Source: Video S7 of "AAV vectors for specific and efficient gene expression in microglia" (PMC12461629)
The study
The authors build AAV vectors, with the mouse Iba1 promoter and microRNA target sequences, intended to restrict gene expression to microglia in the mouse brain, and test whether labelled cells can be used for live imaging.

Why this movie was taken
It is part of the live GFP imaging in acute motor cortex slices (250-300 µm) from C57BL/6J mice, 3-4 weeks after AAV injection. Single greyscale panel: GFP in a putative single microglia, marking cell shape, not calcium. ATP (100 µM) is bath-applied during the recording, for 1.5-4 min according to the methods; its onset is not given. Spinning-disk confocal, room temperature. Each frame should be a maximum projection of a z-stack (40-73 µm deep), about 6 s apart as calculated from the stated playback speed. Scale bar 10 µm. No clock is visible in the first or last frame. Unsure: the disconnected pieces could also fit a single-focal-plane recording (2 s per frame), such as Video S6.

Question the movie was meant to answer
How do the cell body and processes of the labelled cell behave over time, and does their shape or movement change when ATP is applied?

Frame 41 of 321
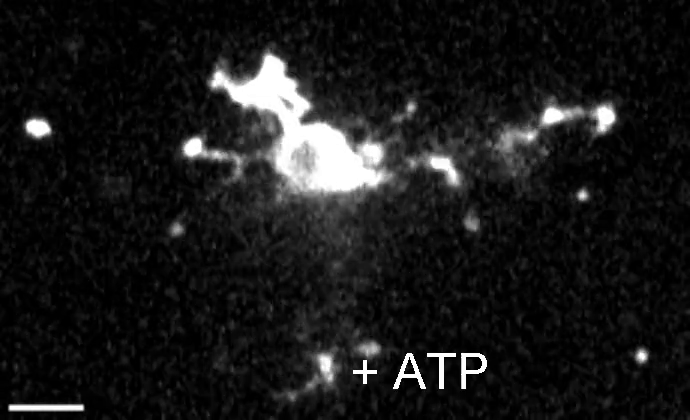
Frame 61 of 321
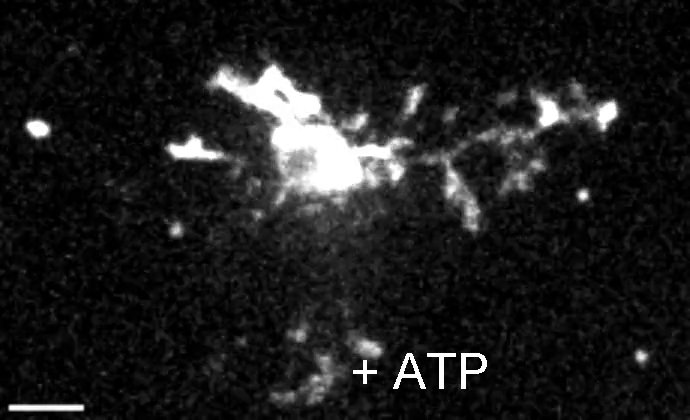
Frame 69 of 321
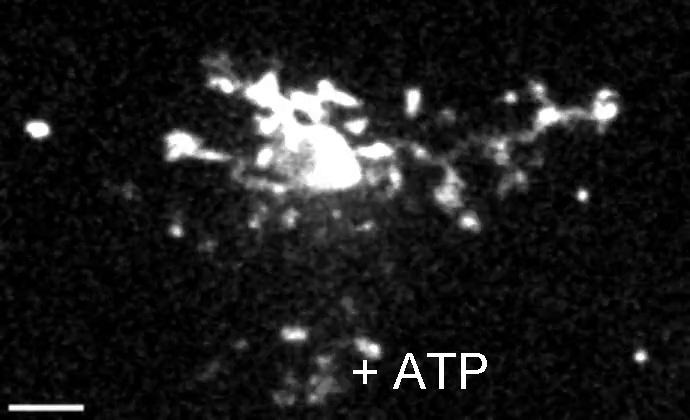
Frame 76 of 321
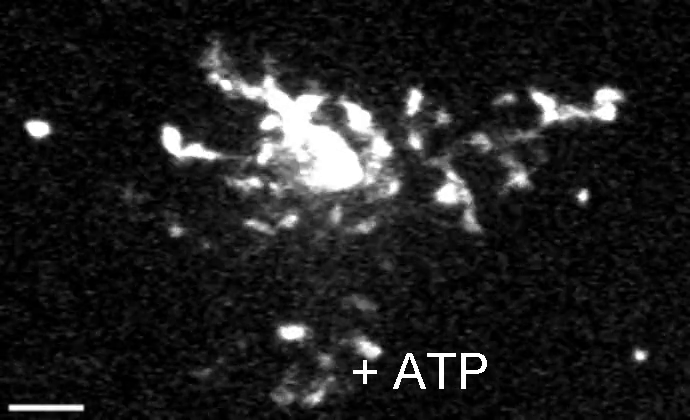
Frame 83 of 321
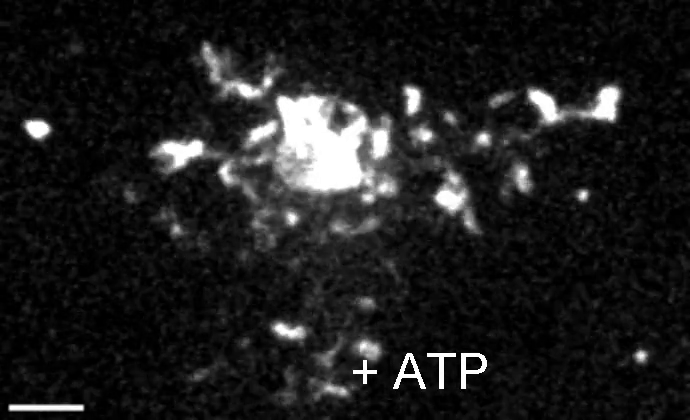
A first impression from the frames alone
The arbor returns to nearly its original layout after extensive remodelling. Seen: at frames 83-112 the arbor is lobed, apparently disconnected and re-formed. By frame 321 the thick arbor, the thin branch ending, the two distal knobs and the bent branch lie close to their frame-41 positions. The notes report overlap with the early outline falling to about 0.4 and recovering to about 0.7. Inference: a scaffold too thin or dim to see (microtubules, adhesions, or channels in the neuropil) may persist while cytoplasm and actin sheets are redistributed. If so, apparent severing and regrowth may be emptying and refilling of fixed tubes.

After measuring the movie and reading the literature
Microglia regain branch layout after brief ATP
A brain immune cell briefly given ATP sends out many blobs and sheets, then over about 5-20 minutes withdraws most of them and ends close to, though not exactly at, its original branch layout.

The decisive tests of mechanism cannot be run on these movies: there is no membrane or microtubule label, no second ATP pulse, and no recording with ATP left on. What follows is about shape.

When ATP reaches this cell, its branches do not lengthen evenly. They swell into bulbs and sheets, new blobs appear around the cell body, and the thick upper arbor loses its bright base. The first reader noticed that by the end the cell looks much as it did before. That is correct. The movie is the 25-plane projection in Figure S5B, so this is not a cell moving through one focal plane.

With soma and fixed spots excluded, overlap with the pre-ATP outline is 0.78 at first, falls to 0.32 and recovers to 0.64; other thresholds and area-matched masks agree, and rotated or mirrored outlines reach at most 0.20 at that threshold. Overlap recovers from its minimum in 7 of 7 regions, but fully in none. The two distal knobs end within 0.3 µm of their start; the left branch recovers least. Only 10% of newly occupied pixels remain, while 37% of original pixels stay occupied almost throughout. Against strict path memory, just 43% of fully emptied pixels are refilled.

The suggested hidden scaffold is not shown. In one of four branches tested, the two-knob branch, a dim GFP link remains above dark ground during the response, so apparent fragments there need not be severed. The left stalk is visible by eye, but its intensity, like that of the bent branch, is too close to soma glow for proof. The thick arbor is the real uncertainty: around frames 82-98 its base opens, any thread is lost in glow, and the outer arm stays nearby as a chain that rejoins by frames 100-110. Refilling, sideways displacement and true retraction all remain possible.

The fall and rise repeat in 3 of 3 ATP projections, with limits: S9 recovers only to 0.60, and S8's compact shape weakens its rotation test. Two cells without ATP also lose overlap, to 0.57 and 0.49, as sheets sweep about on thin stalks that hardly move. Keeping a layout while tips change may thus be ordinary for these cells (inference).

The paper describes extension and increased motility; its Figure S5B displays the recovery without comment. A review I opened says ATP-driven outgrowth lasts as long as ATP is applied; its 2014 source, titled 'transient', I did not open. The return is expected in kind, and the measurement is a modest addition.

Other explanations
(1) Invisible scaffold with emptied and refilled tubes (reader's idea): about 12%. Not excluded; no microtubule, adhesion or membrane label. The two-knob branch needs no invisible link, because dim GFP remains there; the thick arbor's gap is where a hidden link could exist, at the glare limit.
(2) True severing or full retraction with regrowth along the same path in the thick arbor: about 15% for that arbor. The gap fits; the outer arm nevertheless persists as a curved chain beside its old position and is rejoined by frames 100-110.
(3) Focal change making the cell seem to leave and return: under 5%. Projection of 25 planes; fixed spots do not change with it.
(4) Overlap produced by immobile soma, spots, saturation or general shape: rejected in S7 (soma and spots excluded, four mask definitions agree, rotation maximum 0.20-0.25 against 0.64-0.67); not rejected in S8 (null 0.47).
(5) Ordinary turnover of mobile tips, not ATP: contributes. S4 and S5 lose overlap without ATP. In S7 itself pre-ATP overlap over 40 frames stays 0.79-0.80, so the fall to about 0.3 in this cell follows the ATP label.

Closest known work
Nearest paper opened: PMC4717304 (review, passages): ATP outgrowth 'persisted as long as ATP was applied', and bulbous endings form. Same: outgrowth tied to the presence of ATP. Differs: no overlap with the earlier outline or fate of named branches in the passages read. Its source, Dissing-Olesen et al. 2014 (PMC6802598, NOT opened; title 'Activation of neuronal NMDA receptors triggers transient ATP-mediated microglial process outgrowth'), is probably the closest primary result and could already show the return. PMC7982483 (review, passages): bulbous tips on ATP; cites Bernier et al. 2019, separating tiny tip filopodia from large processes. PMC13296839 (passages): local ATP extends near processes while distal ones retract; no return in the passage. PMC5783715 (passages): surveillance and ATP-directed motility in slices; no washout return found. PMC2857828 (passages): focal ATP increases spinal microglial motility; no match. Left as new: only the overlap time course and the branch-by-branch account.

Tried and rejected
First connectivity test and first regional boxes used misplaced vertical coordinates (a check wholly; the left, knob and bent boxes); redone in a check, and only those values are used. Dark ground is a fair null for distant parts but not near the soma: the 'below' null gave 55-60 (minimum 49) from glow or new blobs. I therefore withdrew proof of continuity for the thick arbor, and also for the left and bent branches, from weakest-link numbers. Single-plane reading rejected from Figure S5B. S8 rotation null too high to prove branch-specific recovery. Targeted searches did not return Dissing-Olesen 2014 or Nimmerjahn 2005.

